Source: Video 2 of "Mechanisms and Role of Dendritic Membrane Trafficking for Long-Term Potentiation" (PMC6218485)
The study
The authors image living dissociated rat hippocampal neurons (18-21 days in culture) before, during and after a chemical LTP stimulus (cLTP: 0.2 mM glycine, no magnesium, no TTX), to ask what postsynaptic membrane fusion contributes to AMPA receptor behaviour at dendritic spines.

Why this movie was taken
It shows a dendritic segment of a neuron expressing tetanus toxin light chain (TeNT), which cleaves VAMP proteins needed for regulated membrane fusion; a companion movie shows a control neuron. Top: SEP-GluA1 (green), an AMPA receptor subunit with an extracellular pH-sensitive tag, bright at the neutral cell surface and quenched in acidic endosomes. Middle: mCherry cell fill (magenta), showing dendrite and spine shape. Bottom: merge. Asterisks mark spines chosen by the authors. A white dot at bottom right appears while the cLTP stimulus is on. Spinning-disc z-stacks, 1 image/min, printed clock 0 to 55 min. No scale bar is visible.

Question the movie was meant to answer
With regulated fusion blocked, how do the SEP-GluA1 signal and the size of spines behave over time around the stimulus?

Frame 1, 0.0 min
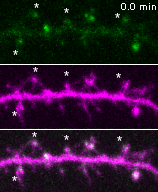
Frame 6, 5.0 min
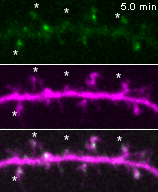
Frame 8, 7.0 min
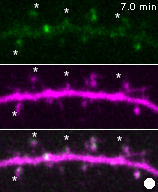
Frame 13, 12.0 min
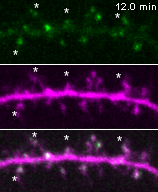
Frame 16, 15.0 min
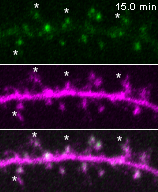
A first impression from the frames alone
A filopodium-like process becomes a receptor-bearing spine despite TeNT. Seen: a thin, receptor-poor process at 0 to 4 min almost disappears at 5 to 7 min, returns by 9 min, has a compact mCherry head by 14 min, enlarges by about 20 min, and carries bright compact SEP-GluA1 from about 23 to 25 min until the end. The head precedes the strong receptor gain by several minutes. Inference: this resembles the maturation of a new or weak synapse, in which actin builds the head first and receptors are trapped later. It is the strongest lasting gain described in this dendrite, yet it is not one of the marked spines. It suggests that TeNT-sensitive fusion is not required at every site, or that the block is incomplete.

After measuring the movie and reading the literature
A thin dendritic process becomes a receptor-rich spine
In one neuron with regulated membrane fusion blocked, one of five thin dendritic processes followed, which already held a faint receptor spot, thickened into a rounded spine and kept about 3.5 times more surface glutamate receptor signal to the end of the movie; whether the stimulus caused this is untested.

Two tests that would decide the meaning of this event cannot be run: no unstimulated TeNT neuron is available, and no synaptic marker was imaged. What follows is one site in one dendrite.

Spines are thought to need vesicle fusion to hold the AMPA receptors gained in LTP. Here tetanus toxin light chain is expressed, and the four marked spines end near baseline receptor signal (0.76- to 1.24-fold). Just below the shaft, an unmarked thin process does the opposite. Its axis ratio falls from 2.16 to 1.19 by 24-29 min. Its cell fill rises 2- to 2.4-fold and its SEP-GluA1 3.4- to 4-fold, and both hold to 55 min. The gain is the largest in the dendrite in fold and in absolute units. Drift, bleaching and saturation do not explain it.

The first reading needs narrowing. The process was not empty: a faint SEP spot sits there from the start. Its fading at 5-7 min is shared by all five thin processes followed, so focus or a dendrite-wide effect at solution exchange may contribute. The order 'head first, receptors later' is weak: half-rise differs by about 2 min, yet receptor is already raised at 8-13 min when volume is not.

Nor is this a rule. Only 1 of 5 thin processes converts; a second gains modestly, and three do not keep a gain. Among 11 gaining non-shaft puncta, 4 keep at least half of the gain, and retention is unrelated to baseline receptor (rho = -0.06, p = 0.85). The two weakest sites lost theirs. My earlier suggestion that weak sites retain better is therefore withdrawn. The control movie shows similar late gains at weak sites (4 of 8 keep at least half), so the event resembles ordinary spine plasticity that happens to occur under TeNT.

The paper already makes room for it: the gain is lost in 'a significant fraction' of spines, the mean stays near 1.6-fold in Fig. 2F, and roughly 10-15% of TeNT spines show no loss in Fig. 2G (read by eye). The other figures and the supplement do not address it.

Whether the stimulus drove the change, how receptors arrived and whether the block was complete in this cell are untested. An incomplete block is possible, although TfR-SEP insertion was reported as fully blocked in other TeNT neurons. What remains is a clear single example of a thin, weakly labelled process becoming a lasting receptor-rich spine in a TeNT neuron.

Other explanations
1. A head rotating into view or an overlapping neighbour (about 0.10). FOR: the shared dip and the jump at 20 min (4814 to 7725, 4856 at 22 min). AGAINST: 5 um z-stacks, fixed SEP position, smooth SEP rise, SEP gaining relative to mCherry.
2. Spontaneous turnover not driven by cLTP (about 0.4, compatible with the best reading). FOR: the main rise comes about 10 min after the stimulus; 3 of 5 thin processes go elsewhere. AGAINST: SEP starts to rise from 8 min, and two marked spines also peak at about 20-23 min. Undecidable without an unstimulated movie.
3. Incomplete block in this neuron (about 0.15). FOR: no fusion readout here, and 4 of 11 gaining puncta keep at least half. AGAINST: TfR-SEP insertion reported as completely blocked under TeNT in other neurons; all four marked spines end at 0.76- to 1.24-fold.
4. SEP unquenching or display change (under 0.05). AGAINST: mCherry rises too, and the published quenching is a transient loss in the shaft. Display filtering of images is stated in the Methods, so absolute values are approximate.

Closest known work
PMC6218485 (source, opened) is nearest: same movie and assay, and it already plots TeNT spines that keep their gain. What is left as new is only that one keeper began as a thin process with a faint receptor spot.

PMC4031140 (opened, passages): chemical LTP in cultured hippocampal neurons enlarges a subset of small spines; it concerns MMPs, not TeNT.

PMC5476769 (opened, passages, review): filopodia can evolve into thin and then mushroom spines; no TeNT.

PMC4273633 (opened, passages, review): blocking dendritic SNARE fusion blocks LTP; the general expectation that a keeper departs from.

PMC4619507 (search abstract only): postsynaptic VAMP2, tetanus toxin and GluA1.

Papers on nascent-spine maturation and on growth preceding receptor gain are recalled from memory and were not returned by the searches: leads only.

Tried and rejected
- My own earlier claim that this was the thinnest, most receptor-poor site: wrong. Two sites start lower in SEP and mCherry, and both lose their gain.
- Weak baseline predicts retention: rho = -0.06, p = 0.85, TeNT n = 11; control rho = -0.45, p = 0.26, n = 8. Retention is normalised and the non-shaft cut (mCherry below 150) is mine.
- Drift, saturation, bleaching: excluded.
- Strict head-then-receptor order: not upheld; similar lags at the marked middle spine and some control sites, the reverse at others. Cross-correlation is broad and uninformative.
- Control x 18, y 38 (4.6-fold) lies beside marked x 16, y 43, whose signal probably moved; it is one of the 4 of 8 control keepers, so that count is soft (inference).

